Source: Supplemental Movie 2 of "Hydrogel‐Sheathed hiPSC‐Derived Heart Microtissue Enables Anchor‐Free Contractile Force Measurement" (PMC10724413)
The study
The authors use a coaxial microfluidic device to make long fibers with a core of human iPSC-derived cardiomyocytes and fibroblasts in collagen, inside a calcium alginate hydrogel sheath (core about 50–100 µm, outer diameter about 200 µm). They study tissue formation, contraction and drug responses in such fibers.

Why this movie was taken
It is part of the search for stable culture conditions. It is a macroscopic view of fiber-shaped tissue with 75% cardiomyocytes and 25% normal human ventricular cardiac fibroblasts, kept in FGM-3 medium for 36 days. No drug is mentioned. It is a single panel, apparently transmitted-light (phase-contrast) imaging with no fluorescent markers. Many fibers overlap at different depths. No clock or scale bar is visible in the frames seen; frame interval and playback speed are not stated. Another supplementary list uses the number S2 for a day 3 movie in the same medium, so the culture day is not fully certain.

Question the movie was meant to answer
What is the condition of the fibers after long culture, and is there any movement in them, where and with what timing?

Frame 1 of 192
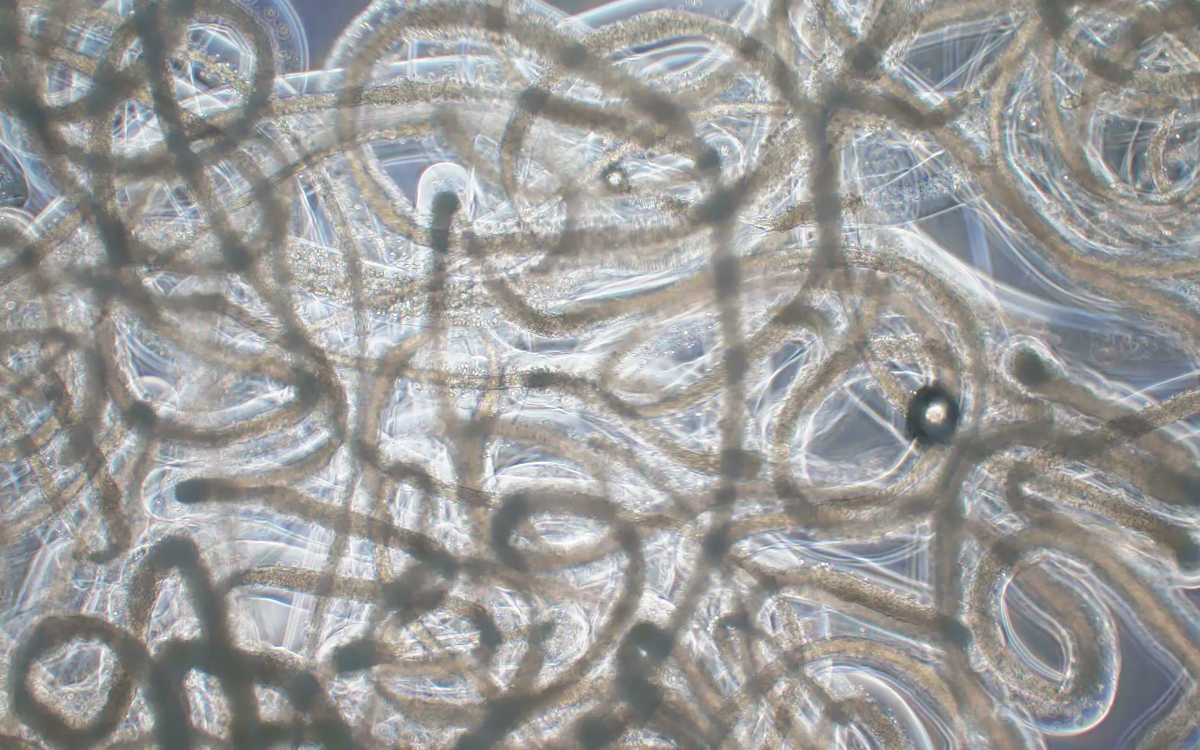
Human iPSC-derived cardiomyocytes, mixed three to one with ventricular fibroblasts in collagen, have formed long cords of tissue, each enclosed in a calcium alginate sheath. In engineered heart tissue generally, fibroblasts pull on and remodel the collagen, packing the myocytes together. The myocytes join mechanically through adherens junctions and desmosomes and electrically through gap junctions. Immature iPSC-derived myocytes often fire spontaneously; calcium entry then triggers more release from the sarcoplasmic reticulum, and the sarcomeres shorten. A well-coupled cord should therefore twitch along its length almost together, whereas separate cords may each keep their own rhythm. The soft sheath confines the tissue while letting nutrients through and allowing it to deform.

At this moment the tissue is compact and largely continuous: dense, granular cords run unbroken through many bends, without obvious widespread fragmentation after the reported 36 days. Several cords end in smooth, rounded tips with clear hydrogel beyond them, which probably reflects compaction away from the sheath, although the gap could date from fiber formation. Unlabelled tissue cannot reveal cell identity or prove viability, and one frame cannot show beating. The coming frames will test whether these cords still contract, and whether they do so together.

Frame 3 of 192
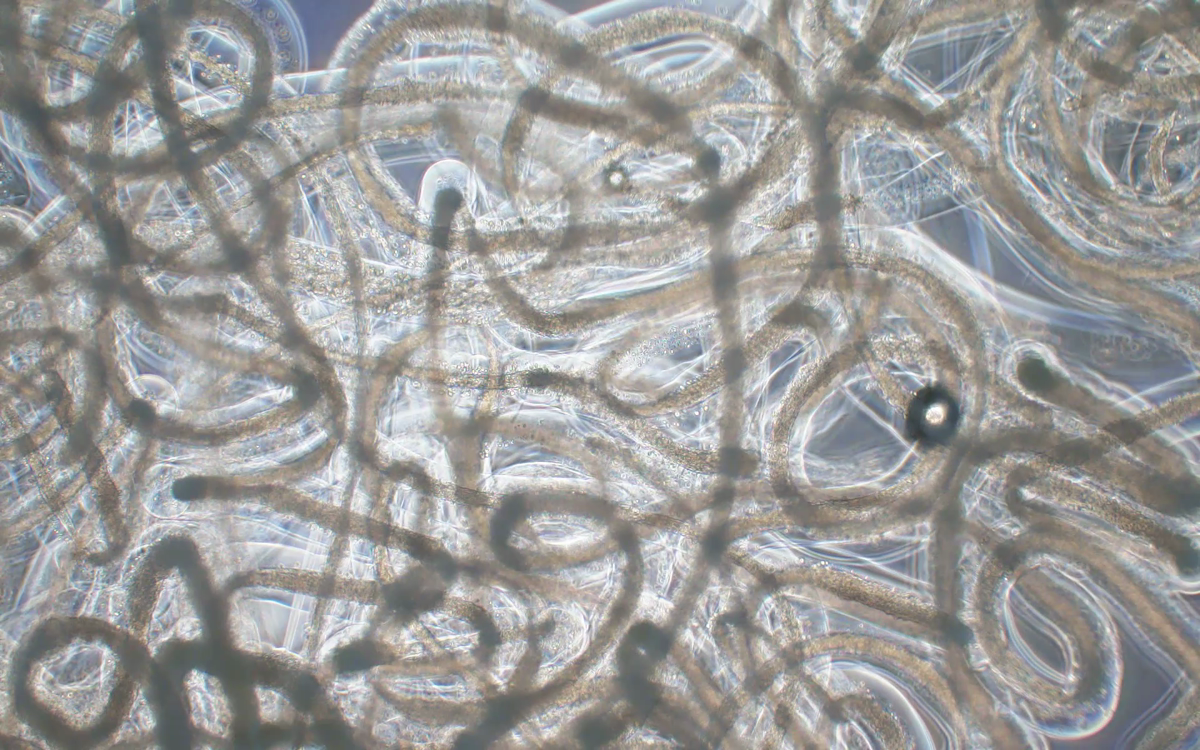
Part of the tissue is beginning what looks like a contraction stroke, the first hint that the myocytes still shorten. Between the last two frames, the upright central cord moves toward the capped sheathed end, while the wide loop on the far side of that end moves the opposite way, toward the cord. Each travels about an eighth of a core width in one frame. Two distant cords drawn toward each other cannot be drift of the whole field, and fit coupled myocytes shortening after a rise in calcium.

Other cords move too. The free tip beside the large bubble first draws back along its own axis, away from the bubble, then partly returns. The curled cord below it shifts about as far in the same first step, so this tip is not moving alone. In the upper middle, the capped end tilts slightly and its hydrogel outline follows, as a soft sheath should.

The shifts are much smaller than a cord's width, and flow in the medium or a tug from a touching neighbour could still move loose fibers. Only repetition at regular intervals would establish beating, so neither rhythm nor synchrony can be judged yet.

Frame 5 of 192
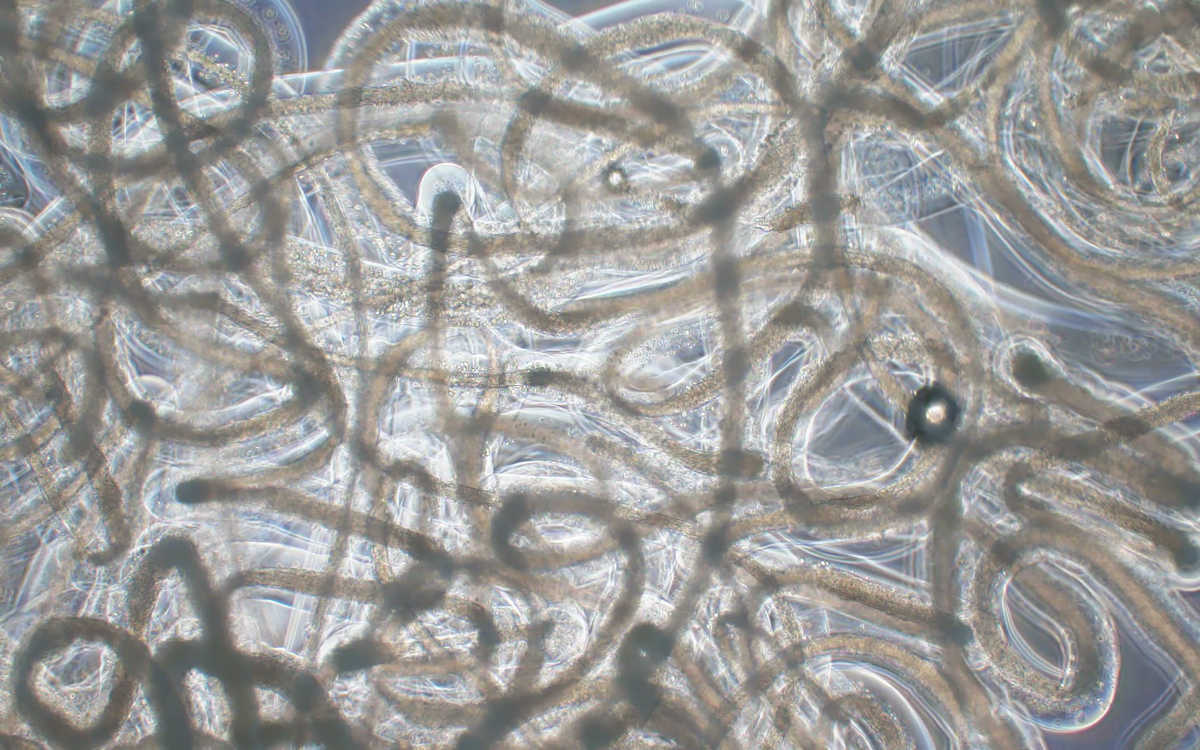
The first stroke peaks and begins to reverse, which makes contraction in some cords more likely. The upright central cord and the wide loop beyond the capped end are closest together at the intermediate frame, then both are already moving apart. A fast pull followed at once by elastic return is what a twitch would give, as calcium is taken back up and stretched collagen and alginate recoil.

Other cords are in other phases. The free tip beside the large bubble extends along its axis toward the bubble, as relaxing tissue would. The free end at lower left instead draws toward its own shaft and dips, as a shortening cord would. The curled cord below the large bubble moves most of all, by nearly a fifth of a core width toward the middle of the tangle, while the bubble ends close to where it started. Flow or a tug from touching neighbours could explain some of this, but not a drift of the whole field.

The capped end swings back and its gel looks broad again, so the alginate bends with the tissue and recovers. One cord relaxing while another shortens hints at separate pacing, probably because the sheaths block gap-junction contact between cords. One excursion and return is not yet a rhythm.

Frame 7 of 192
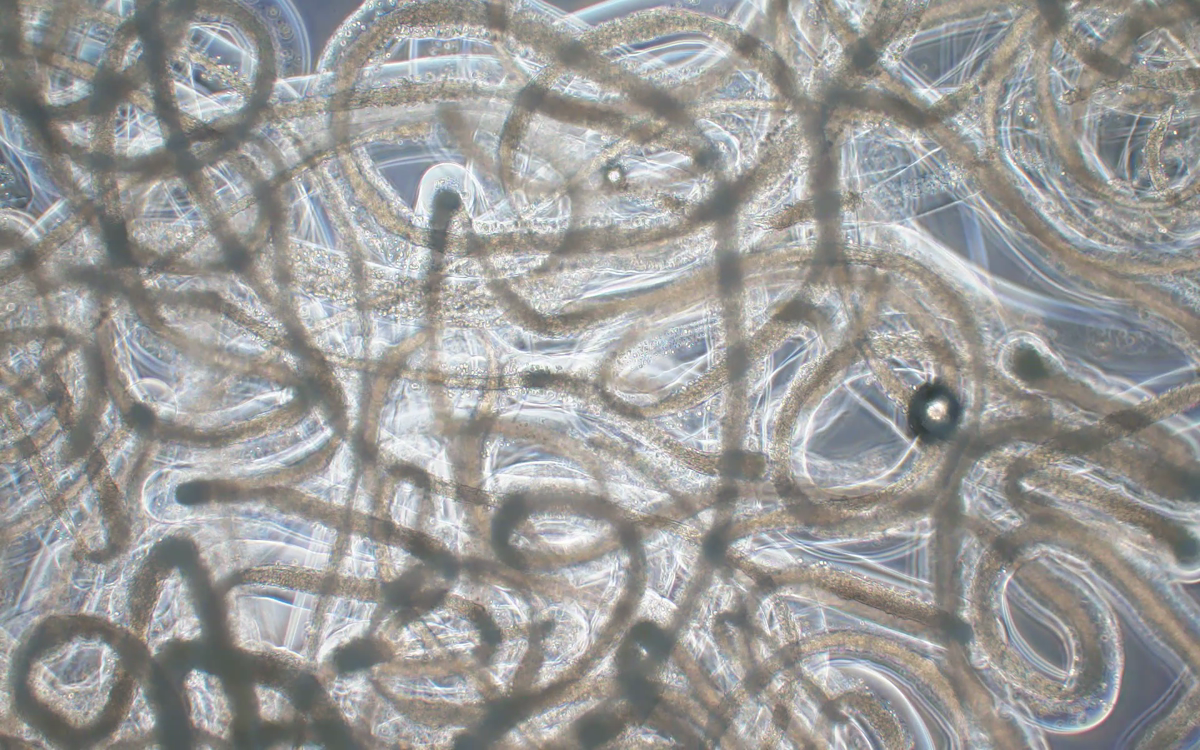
Two phases of a beat are visible at once in different cords. The upright central cord and the wide loop beyond the capped end finish moving apart and return to rest, completing a stroke and recovery within about four frames. Meanwhile the free end at lower left reaches its furthest point, drawn toward its shaft and dipped, and has just begun to ease back. That fits a twitch in its own cord, probably triggered by its own calcium release, because it starts after the central stroke has peaked.

Near the large bubble, the free tip edges further out along its axis, and the bubble and the sheathed end below it rise with it. A bubble has no means of contracting, so this shared movement shows that touching gel and medium carry motion between neighbours. A shift in one fiber therefore need not mean that its own myocytes shortened.

The capped end stays nearly still after its swing back, and the ring-shaped cord at lower left moves very little. Such uneven displacement argues against drift of the whole field. No cord has yet repeated its cycle, so rhythm is still unproven.

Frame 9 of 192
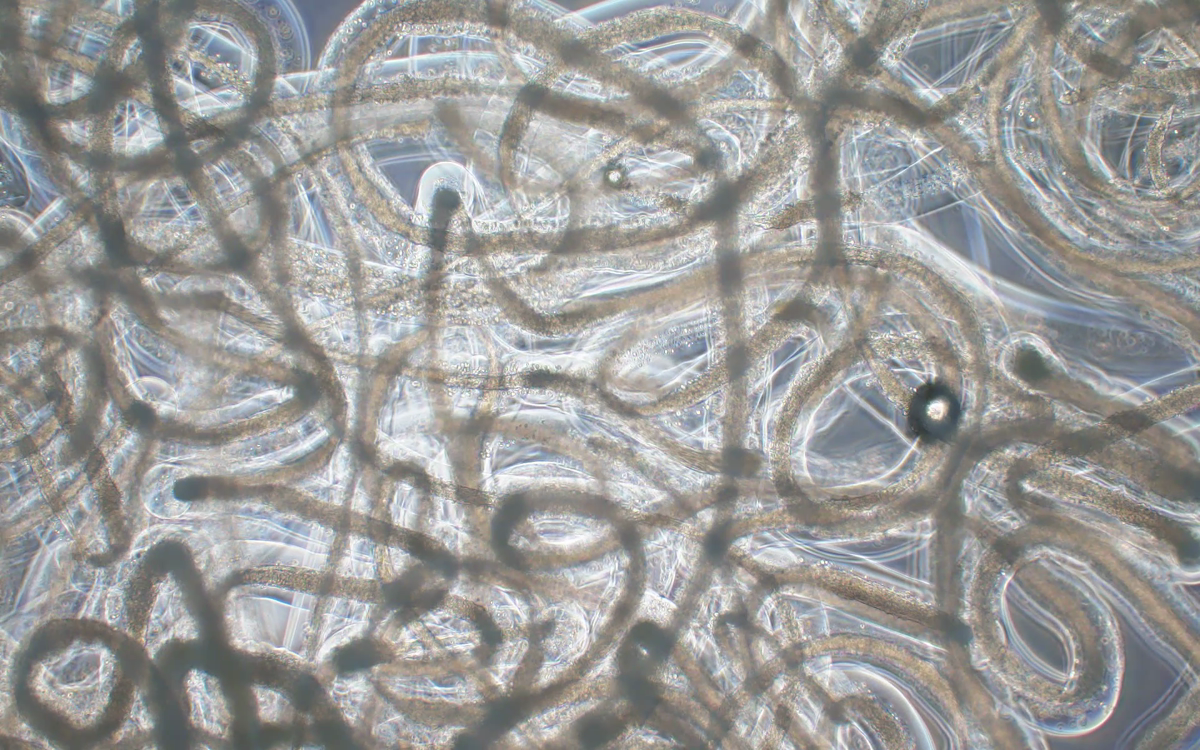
The cords at lower left are now moving most, and their displacement is uneven enough to suggest a local pull rather than drift. The arched cord there shifts sideways, away from the middle of the tangle, and dips slightly. Most of that movement comes early and the arch then nearly holds its place, while the ring beside it and the bubble change little. Shortening myocytes in one limb would bend a curved cord like this, but a tug from a neighbour could do the same.

The free end just above the arch edges back outward along its axis and slightly upward, partly reversing its earlier retraction, as a relaxing cord recoiling with its elastic collagen and alginate would. The large loop above the middle keeps widening outward. Neighbouring cords are therefore in different phases of motion, which fits separate pacing but could also reflect delayed mechanical transfer. No cord has yet repeated a cycle.

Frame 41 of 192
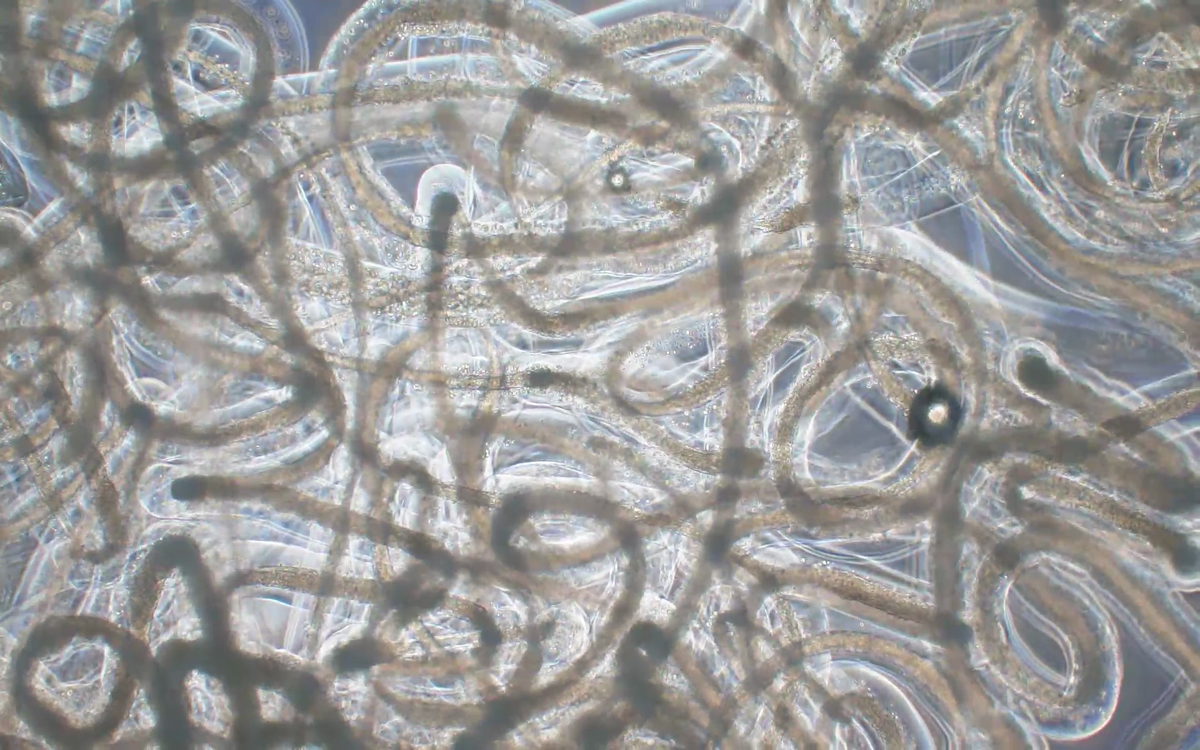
The tissue is beating: several cords now repeat the same stroke at regular intervals, and the intervals differ between cords. The arched cord at lower left strokes again about every nine frames, near frames 17, 26 and 35, and lies at rest toward the middle of the tangle at the end. The upright central cord and the wide loop beyond the capped end stroke together about every eight frames, near 12, 19, 28 and 36. The free tip beside the large bubble draws in about every nine to ten frames. Each stroke lasts two to three frames and is followed by rest, as expected when pacemaking myocytes trigger calcium release, sarcomere shortening and then elastic recoil.

Two cords moving oppositely but at the same moments, as the upright cord and the wide loop do, probably share one pacemaker in a continuous or coupled length of tissue. Different intervals elsewhere suggest separate pacemakers behind separate sheaths, although a few beats are too few to be sure. Rocking medium would impose one rhythm on all of them.

The cords keep their courses and thickness, so the collagen, cell junctions and alginate take these repeated strains elastically. The nearby small bubble has shifted slightly, which shows only that the surrounding gel or medium gives a little.

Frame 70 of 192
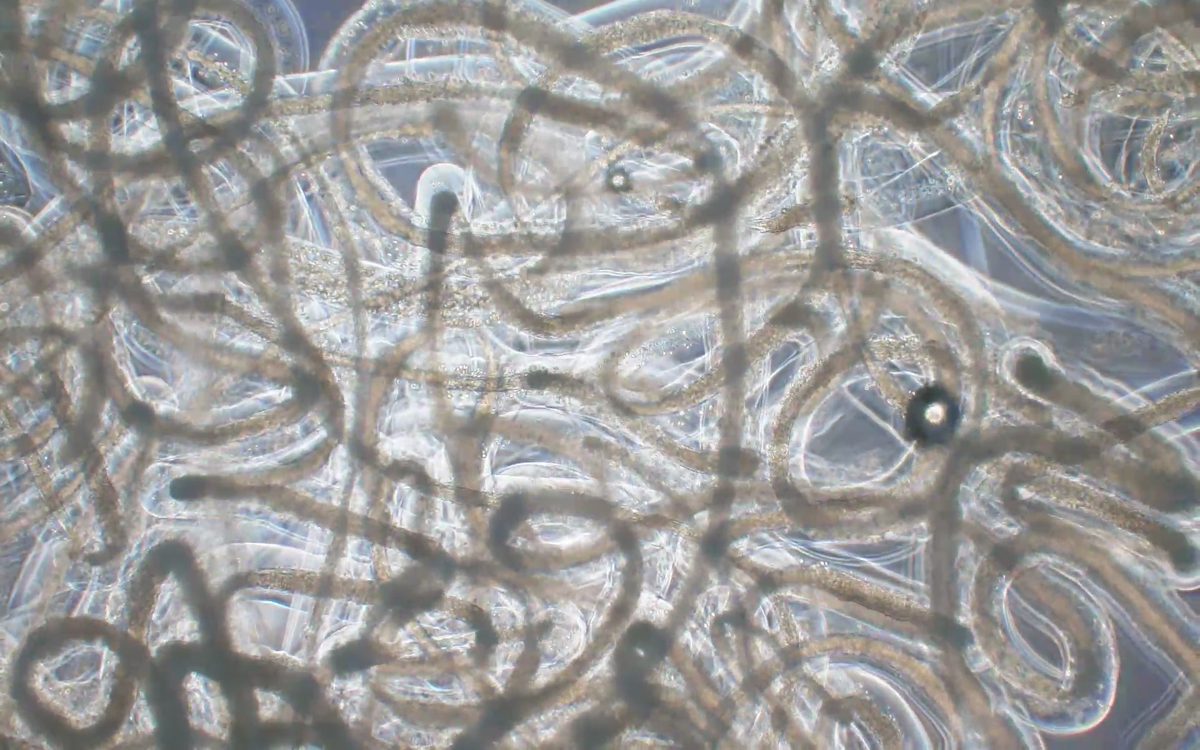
The cords keep beating at their own intervals, and two neighbours now slip out of step, which is better evidence for separate pacemakers. The arched cord and the free end just above it stroke together near frame 44, one frame apart by the next beat, and two frames apart by the one after (62 against 64). Cords driven by one source would keep a fixed lag. Probably each sheath isolates its own electrically coupled myocytes, with no gap junctions between cords.

The upright central cord completes strokes near frames 44, 51, 60 and 68. In the last one it moves sideways over about two frames while the small bubble beside it drops and shifts toward it; both are nearly back two frames later. Rigid drift cannot draw two neighbours together. The capped sheathed end also moves, roughly half as far, so the pull is not confined to one cord. Calcium-driven shortening followed by elastic recoil fits the quick excursion and return.

The arched cord's strokes are larger than in the earliest beats, perhaps because its contacts have loosened or its contraction has strengthened; nothing here separates these. No break or thinning appears.

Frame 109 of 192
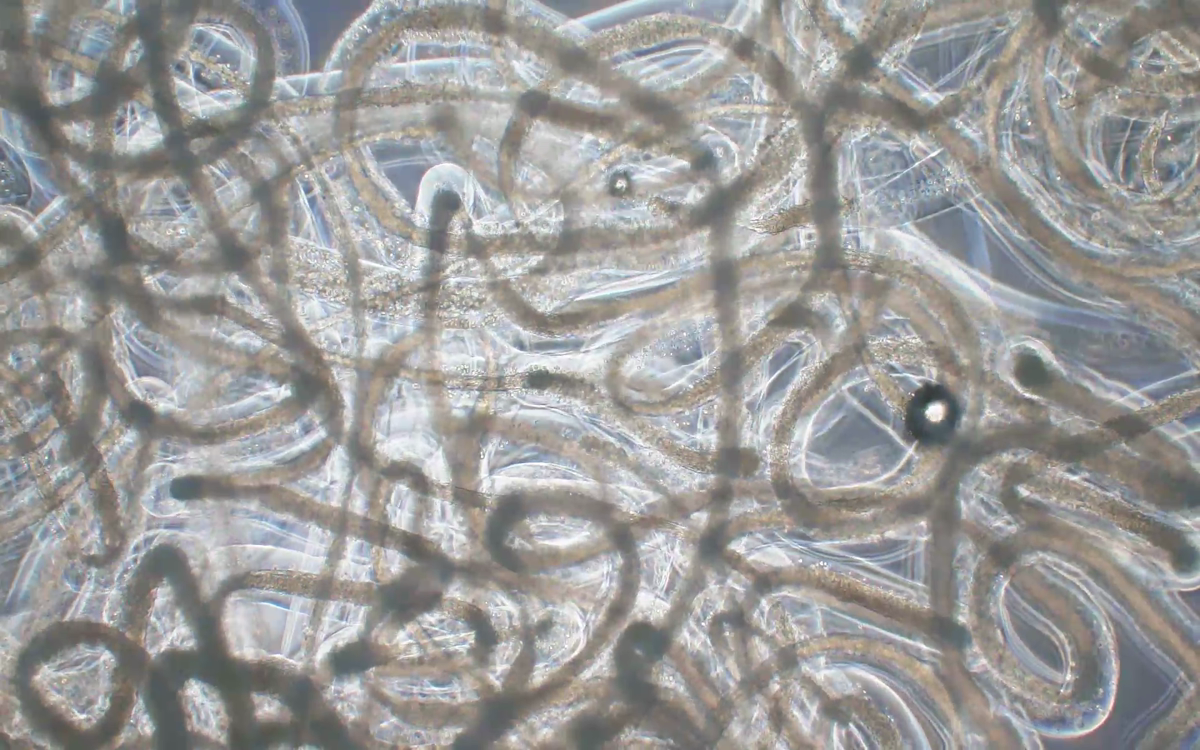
The tissue is still beating in repeated strokes, now against a slow rearrangement of one cord. The upright central cord recovers from one sideways stroke near frame 100, stays almost still for several frames, then shifts back to the same side within one frame, peaking at 108. The spacing is eight frames, as in its earlier beats, so this is a steady rhythm. The large bubble drops slightly with the abrupt shift, so the pull reaches beyond one cord. A fast stroke after rest fits synchronous calcium release and shortening, then elastic recoil; smooth rocking of the medium would be less abrupt.

The arched cord keeps its slower rhythm, with strokes near 71, 80, 90, 100 and 109. It therefore meets the central cord's stroke at 100 only because the two rhythms drift past each other.

Beneath the arch, the horizontal cord slides slowly away from it by about an eighth of a core width, mostly after frame 85, and does not return. Over the same beats the near limb of the arch swings further at each stroke. Probably a contact between their sheaths is giving way, so not all deformation is elastic. No cord breaks or thins. The unstated frame interval prevents conversion to a beat rate.

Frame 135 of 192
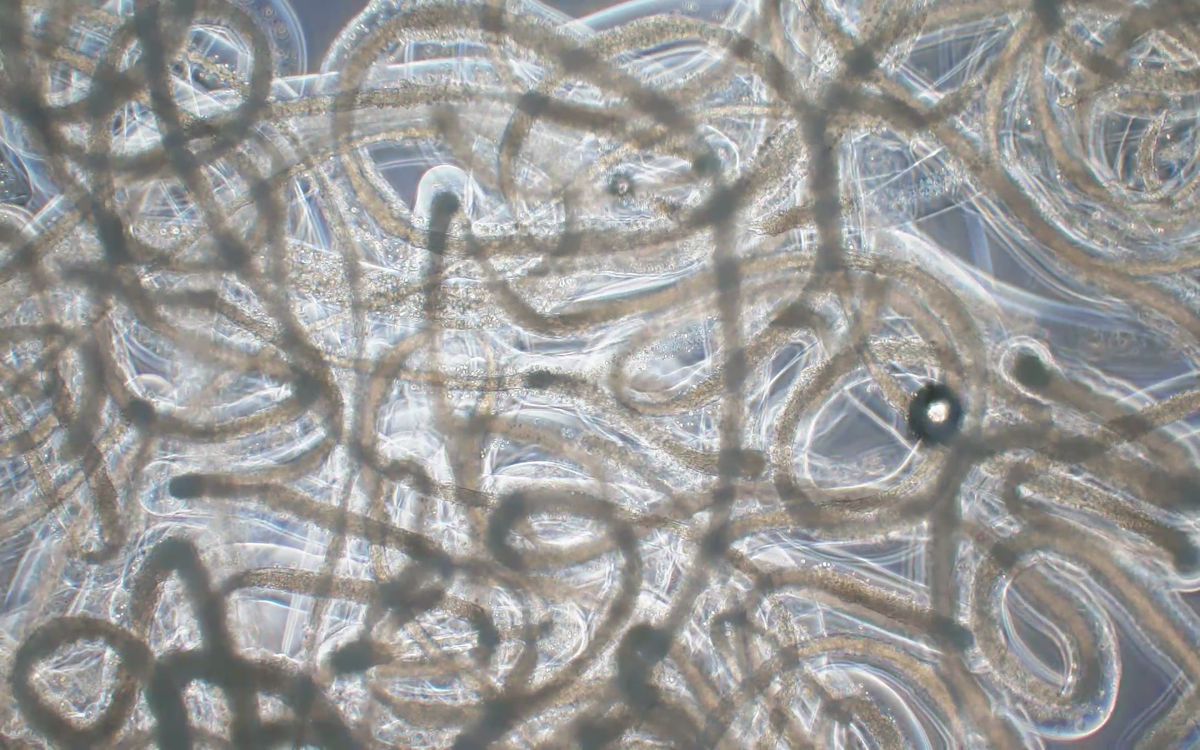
Three cords stroke one after another in this last stretch, each in its own rhythm. The arched cord peaks at frame 128, the free end just above it at 131 and the upright central cord at 133. The arch and that free end now stroke three frames apart, although they coincided earlier, so they are not following one source with a fixed delay. Probably each cord has its own pacemaking myocytes, whose calcium release spreads through gap junctions within the sheath but not across it.

The central cords stay nearly still for about five frames before their stroke. The curved upper end of the upright cord is then pulled sideways, mostly within one frame, and is back two frames after its peak. Its strokes since the previous note fall near 116, 125 and 133, so its interval is still about eight frames.

The small bubble beside it follows the stroke and settles about a frame later than the cord, as material carried passively by gel or medium would. It also rests away from where it began, so its surroundings have shifted slowly.

The cords otherwise keep their thickness, courses and rounded ends. That shows recovery from each stroke over this clip, not long-term tolerance of beating.

